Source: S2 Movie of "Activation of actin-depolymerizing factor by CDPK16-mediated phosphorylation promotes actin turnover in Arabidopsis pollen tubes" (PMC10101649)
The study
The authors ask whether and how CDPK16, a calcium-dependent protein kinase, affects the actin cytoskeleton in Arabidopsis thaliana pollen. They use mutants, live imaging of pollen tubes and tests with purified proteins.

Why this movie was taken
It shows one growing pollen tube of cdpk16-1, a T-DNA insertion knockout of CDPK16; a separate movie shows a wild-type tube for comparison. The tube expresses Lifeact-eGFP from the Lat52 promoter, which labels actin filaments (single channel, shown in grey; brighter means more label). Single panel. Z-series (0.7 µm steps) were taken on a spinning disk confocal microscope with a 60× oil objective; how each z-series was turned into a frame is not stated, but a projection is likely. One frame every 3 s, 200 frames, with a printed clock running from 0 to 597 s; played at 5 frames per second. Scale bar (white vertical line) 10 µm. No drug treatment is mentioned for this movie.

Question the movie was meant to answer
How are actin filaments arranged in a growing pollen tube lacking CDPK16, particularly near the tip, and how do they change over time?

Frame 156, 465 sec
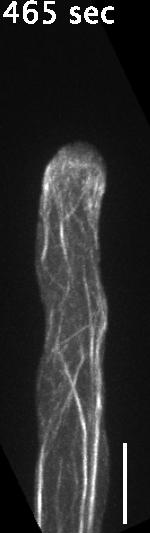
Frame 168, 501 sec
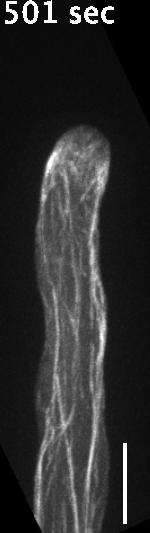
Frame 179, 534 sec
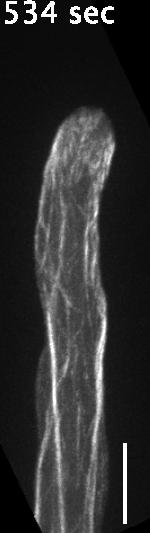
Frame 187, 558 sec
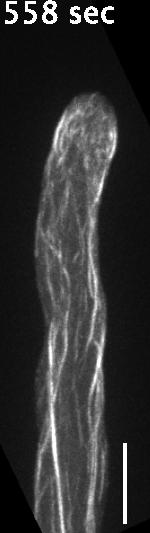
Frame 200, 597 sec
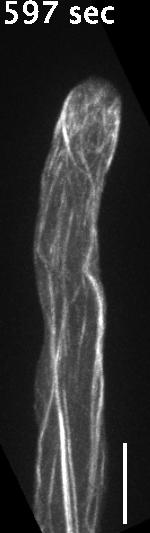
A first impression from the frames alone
One strand of a two-stranded cable buckles into a Z, opens at its corner and leaves a lasting free end while its partner stays straight. Frames: the cable opens into a loop (537 s), closes (543 s) and splits again (546 s). The inner strand folds into a Z at 555 s and is open at the corner at 558 s. The outer strand remains continuous, and a segment with a free rear end persists to 597 s. Established: myosin sliding can compress actin bundles, and in other systems bending promotes severing. Inference: strands within one cable carry opposed loads, so one buckles while the other acts as a strut. This may be mechanically assisted breakage that does not need CDPK16.

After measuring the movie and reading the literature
Buckled strand of an actin cable comes apart
In one growing pollen tube lacking the kinase CDPK16, a strand of an actin cable folded sharply and came apart at or near the fold within about 12 seconds; three such openings were seen in two tubes, one of them in a normal tube, but whether the bending broke the strand is untested.

The event is real, but its cause is untested. No curvature comparison, z-stack, faster imaging or myosin inhibition is available, and the openings were picked by eye because they folded.

On the right flank of the cdpk16-1 tube, an actin cable opens a slit at 537 s, closes it at 543 s and splits again at 546 s. The inner strand bows inward until, at 555 s, it meets the cable through a nearly horizontal limb and a sharp corner. Its companion stays unfolded along the curved flank. Link signal falls from about 140-150 at 555 s to 100-107 at 558 s and background at 561 s, with a cable-side stub in one frame. The front segment keeps a rear end in nearly the same place to 597 s.

A second fold further forward, apparently on the same strand, opens by 588 s. In wild type, one clear fold opens between 537 and 540 s; two other candidates are uncertain. That makes three clear openings in two tubes, one per genotype. The sequence is not confined to the mutant; rates cannot be compared.

The likeliest reading is that one strand is compressed, unzips, buckles and parts near the bend. Fold, gap and lasting end are seen; breakage is inferred. Several measurements count against a simple version. Traced slack is not monotonic (0.8, 0.6, 1.3 um). The first slit healed. The free end dims by half without clearly shortening, which peeling or focus loss could also give. In the wild-type case the fold lasts one frame and meets a bundle that already had a sharp end. Peeling of two overlapped filaments is therefore a serious rival. Opposed loads on the two strands are not demonstrated, and myosin, growth against an anchor or an organelle could each supply the push. Other severing proteins remain in the mutant, so independence from CDPK16 means only that the sequence occurs in this one knockout tube.

The source paper measures severing in living tubes for apical filaments only, and Fig 1A stops at 540 s, just before the event. The nearest known result is a pollen review whose figure legend describes shank bundles splitting, with one daughter then severed. Myosin XI is reported to buckle plant filaments and promote severing (citing Cai et al. 2014), and purified myosin buckles and breaks actin. What remains possibly new, after a limited search of open papers, is only the visible fold before the gap in pollen shank cables: a good example of a known kind.

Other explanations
1. Overlap coming apart (about 30%): two filaments zipped end to end peel apart at the fold; no actin is cut. For: little later shortening; in the clear wild-type case the lower bundle already had a sharp bright front end near y 468 at 525-534 s, and the folded thin strand is seen in one frame only. Against: limbs look continuous round the corner at 552-555 s in the main event.
2. Severing or debundling independent of curvature (about 10%). For: debundling then severing of one daughter is known in the shank. Against: all 3 openings lie at or beside folds, but they were chosen that way, so this is weak.
3. Leaving the focal volume, or projection overlap (about 5%). For: dimming from 125 to 58. Against: the inner segment stays traceable and the gap persists for 36 s.
Source of the push, not separable here: myosin sliding, elongation against an anchor (0.489 um/s for apical filaments in this mutant; slack rose about 0.24 um/s between 552 and 555 s but fell in the interval before), or a passing organelle. Tube lean as the cause is unlikely but untested.

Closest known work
Nearest: PMC4287052 (opened), pollen-tube review; Fig 2D legend describes Arabidopsis shank bundles splitting in two, one daughter then severed and depolymerised. Same: cell type, region, split then loss of one daughter. Different: the passages I read do not mention a buckle or fold at the break; the figure image was not viewed, nor was Zheng et al. 2013, its data source. Left as possibly new: only the fold before the gap.
PMC13280191 (opened): citing Cai et al. 2014 (not opened), myosin XI buckles plant filaments and its loss reduces severing; epidermal cortical array, not pollen cables.
PMC3545444 (opened): myosin filaments buckle and break actin filaments in vitro, breakage only at low ATP.
PMC10111394 (opened): review of actin bending, reproduces buckling images of Murrell and Gardel 2012.
PMC5077295 (abstract only): actin bundles expelled from contracting or compressed yeast rings; related mechanics only.

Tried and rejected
Transverse-ridge detector: crashed, then twice had orientation wrong, flagging 96-99% of ridge pixels; discarded. The corrected one finds known folds (main frames 183-186, 196; wild type 68-69) but also many ordinary crossings; transverse fraction 2.82% in both movies, so no difference between the two tubes and no event count.
The link measure failed on the wild-type 480-486 s candidate (92, 109, 84 at 480, 483, 486 s, merged with bright neighbours). Its pre-fold values (main 183-184: 61, 60; wild type 178-179: 79, 73) come from before the fold entered the box, so the wild-type 100 to 70 fall rests on one folded frame.
Not done: frame-by-frame survey of the whole cdpk16-1 shank (only 510-597 s partly sampled, 537-597 s complete, and three short windows); wild type viewed as small frames from 177 s on. Curvature against opening rate not measured: too few events.

